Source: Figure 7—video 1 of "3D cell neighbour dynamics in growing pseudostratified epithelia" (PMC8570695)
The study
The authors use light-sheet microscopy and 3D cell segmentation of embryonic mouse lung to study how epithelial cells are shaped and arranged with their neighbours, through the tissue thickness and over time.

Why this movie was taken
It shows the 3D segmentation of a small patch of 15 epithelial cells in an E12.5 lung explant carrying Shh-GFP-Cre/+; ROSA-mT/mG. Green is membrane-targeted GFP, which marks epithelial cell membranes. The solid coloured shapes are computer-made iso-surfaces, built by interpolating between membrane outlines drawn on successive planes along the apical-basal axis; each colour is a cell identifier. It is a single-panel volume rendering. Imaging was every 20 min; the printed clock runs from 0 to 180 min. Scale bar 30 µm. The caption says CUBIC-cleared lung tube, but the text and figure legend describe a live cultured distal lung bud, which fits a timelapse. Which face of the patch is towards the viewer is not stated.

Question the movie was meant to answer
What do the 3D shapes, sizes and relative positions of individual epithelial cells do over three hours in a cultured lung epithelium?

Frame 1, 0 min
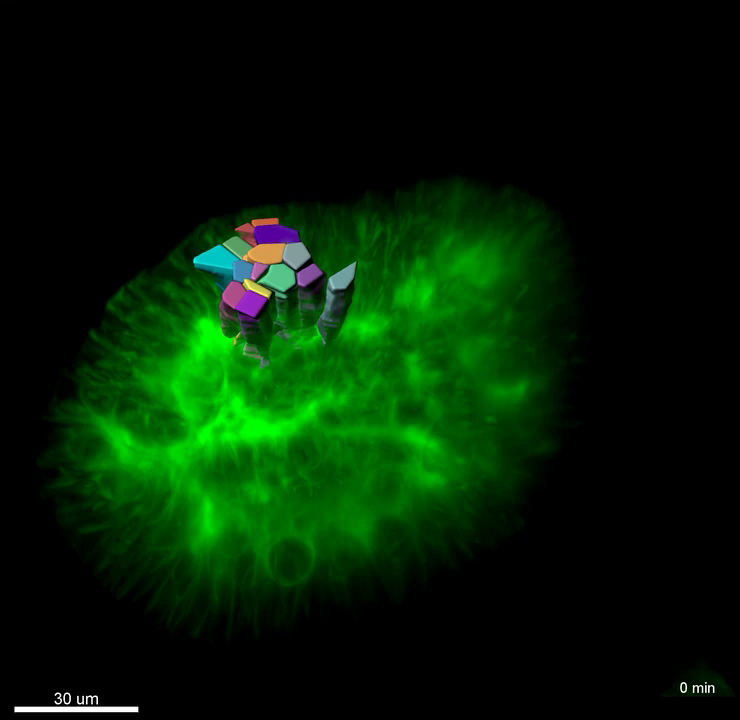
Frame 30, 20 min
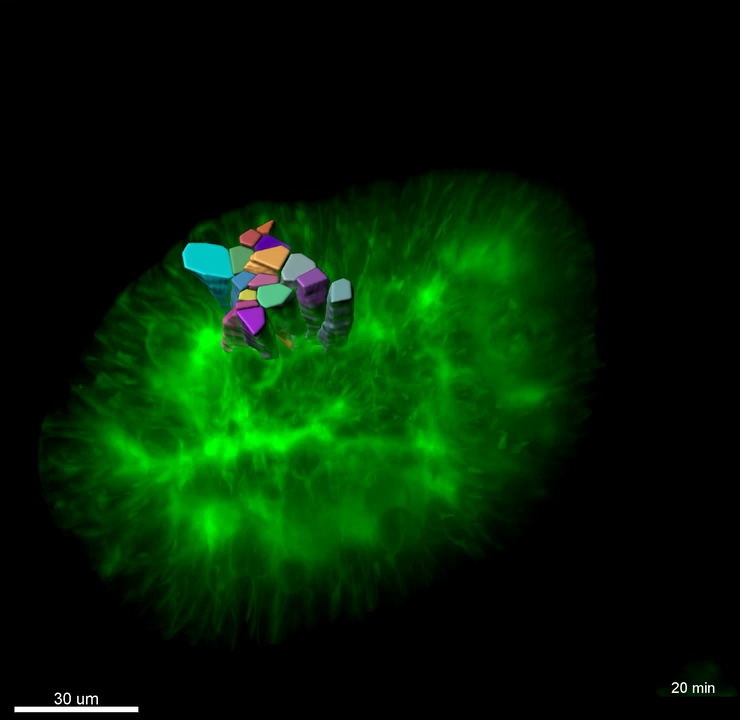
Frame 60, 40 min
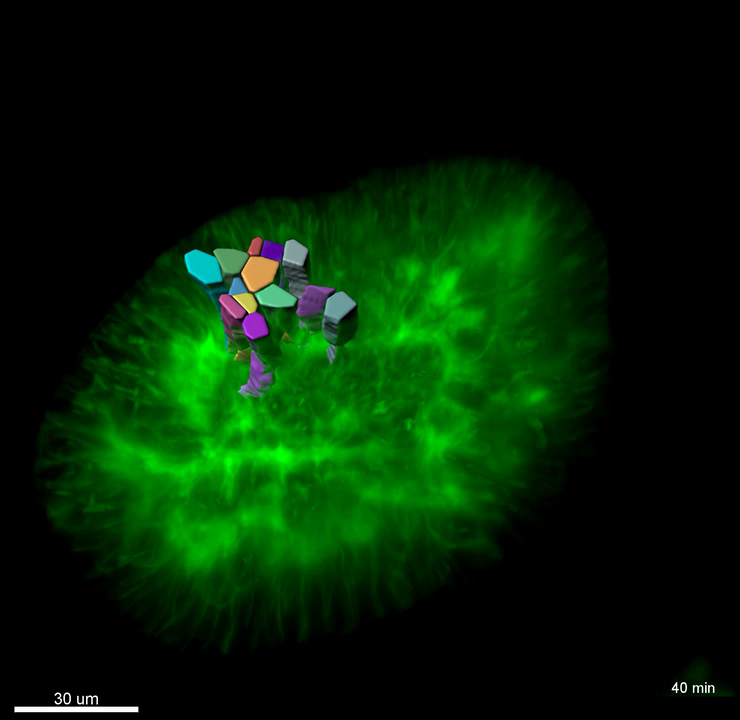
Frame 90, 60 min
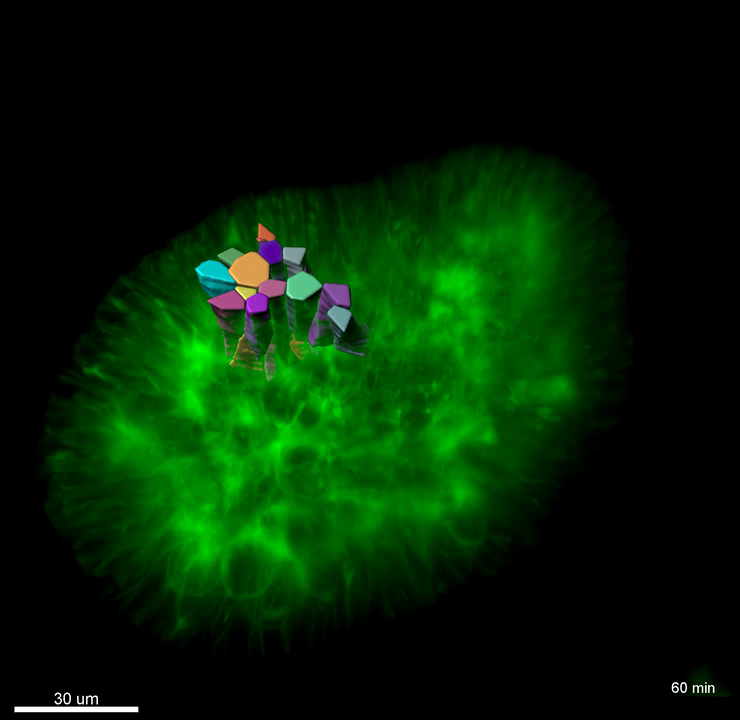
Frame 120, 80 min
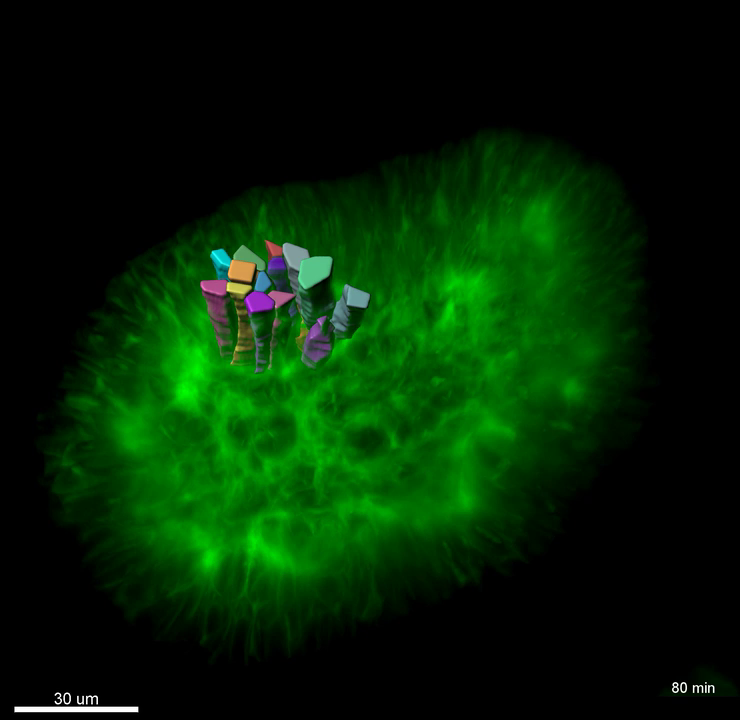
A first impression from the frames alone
One epithelial cell appears to cross the patch from one side to the other, a directional neighbour change rather than a reversible flicker. Frames: at 0, 20 and 40 min the cell's small exposed end sits beside the outer-flank cell. It is hidden at 60 min, central at 80 min, on the opposite side of the centre at 100 min, and only a sliver at 140 min. At 160 and 180 min it lies beside the initially central, broad cell, with the large central cell now between it and the flank cell. The order of positions is monotonic and the original contact is not seen again. Inference: this looks like a true intercalation through a packed epithelium, possibly made easier when the cell is thin at that level. Tilt alone should not reorder cells that end on a common surface, although ends at different depths could shift by parallax. An identity swap while the cell was hidden at 60 min is the main alternative. The notes stress reversible exchanges and do not describe this net displacement.

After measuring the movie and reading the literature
Lung epithelial cell's outer end changes neighbours
In a cultured mouse lung bud, the outer (basal) end of one outlined cell appears to move about two cell widths to new neighbours in three hours, but 10 or 11 of the 14 cells that can be compared also shift by more than one cell width, so it looks like general mixing and not a special crossing.

What cannot be settled comes first. No membrane outlines are published for this patch after 60 min, no nuclei are marked, and two other movies could not test repetition. The claim rests on one cell in one patch.

The cell is the steel-blue one, and the faces seen are basal ends. Its end points are as described. At 0 min it touches six cells, including flank cell cyan; at 180 min it touches none of those six but mint and violet. Blue-cyan distance rises from 1.5 to 3.8 spacings and orange comes to lie between them. The route is less tidy: separation from cyan does not grow between 80 and 120 min, and starting neighbours green and orange are touched again at 80-120 min.

The cell is not special. After fitting overall translation, rotation and scale, or a full affine change, its displacement is 46-52 px (11-13 um), rank 2 of 14; the median is 33-35 px, and 10 or 11 of 14 cells exceed one spacing. Tilt alone is thereby excluded, though end depth and occlusion still affect contacts.

The swap feared at 60 min is disfavoured. Figure 8a shows blue with a tiny basal outline and persisting lateral and apical outlines beside cyan, and 8 of 9 visible contacts survive 40-60 min. A basal end thinning and re-expanding fits; nuclear migration as cause is untested.

The weak stretch is 120-160 min. Blue is a sliver and makes its largest step, 34-35 px. At the strict gap the patch keeps 2 of 11 contacts from 120 to 140 min, no better than shuffled labels (p=0.25); looser gaps keep 7 of 14 and 8 of 15, which do beat them. The other 8 of 9 steps hold at all gaps, one only marginally (140-160, 3 of 5, p=0.056). I therefore give identity error after 60 min 0.22 and general basal rearrangement 0.60.

From 0 to 180 min, 0 of 18, 4 of 23 or 8 of 25 contacts remain, depending on gap.

The paper partly reports this: it states that neighbours intercalate over time, calls relationships fluidic, and stars this very cell in a T1 at 0 and 20 min. Figure 6 supplement 1 adds bulk growth only. Similar short-range mixing is known in mouse ureteric bud tips (PMC4760680). What remains is one cell's later path and a rough contact survival, worth checking in the 3D meshes but otherwise expected.

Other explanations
1. Identity error after 60 min, mainly 120-160 min: 0.22. For: blue is a sliver, largest blue step, strict contact retention at 120-140 no better than shuffled (2/11, p=0.25), no published outlines. Against: blue at 140 (283,270) lies between 120 and 160; looser gaps beat shuffled (7/14, 8/15).
2. Identity swap at the 60 min gap: 0.05. Against: Fig. 8a shows the same colour at three depths at 40 and 60 min in matching deep surroundings; contacts kept 40-60 min are 8 of 9. Limit: same authors' tracing.
3. Rigid tilt or rotation: 0.03. Against: similarity and affine fits leave median residuals of 33-35 px.
4. Ends at different depths hiding or faking contacts: contributes; 0.05 as the whole cause. For: blue lies partly under dark violet at 120-140 min.
5. Directed crossing by a distinct cell: 0.05. Against: rank 2 of 14, yellow moves more, 10-11 of 14 exceed one spacing.

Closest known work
Nearest: PMC8570695 (source, opened, passages and figures): same cells, neighbour exchange over time, blue's first T1 starred. Left as new: only this cell's 60-180 min path and a rough contact survival, both resting on the authors' identifiers.
PMC4760680 (opened, passages): mouse ureteric bud tips, extensive rearrangement of labelled clones; daughters disperse 1-3 cell diameters at mitosis. Same: short-range mixing in a branching bud. Differs: kidney, mosaic labels, no contact survival in passages read.
PMC11112164 (opened, passages): sea star embryo, live 3D segmentation, apico-basal exchanges tracked in time and tied to division. Differs: organism and question.
PMC6063940, PMC10300433 (abstract only, not opened): scutoids; mammary tip motility.

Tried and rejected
Rigid tilt: rejected by leave-one-out fits. Swap at 60 min: disfavoured by Fig. 8a and 8 of 9 contacts kept at 40-60 min. Blue as outlier: rejected, 2nd of 14. Monotonic separation from cyan: not supported at 80-120 min. 'Gradual decay, no jump' (my earlier wording): withdrawn; at the strict gap step 120-140 is no better than shuffled (2/11). 'All contacts lost': withdrawn, depends on gap. 'Nearly every cell': narrowed to 10-11 of 14. Fig6-video3 and Fig6-video2: cannot track single cells.

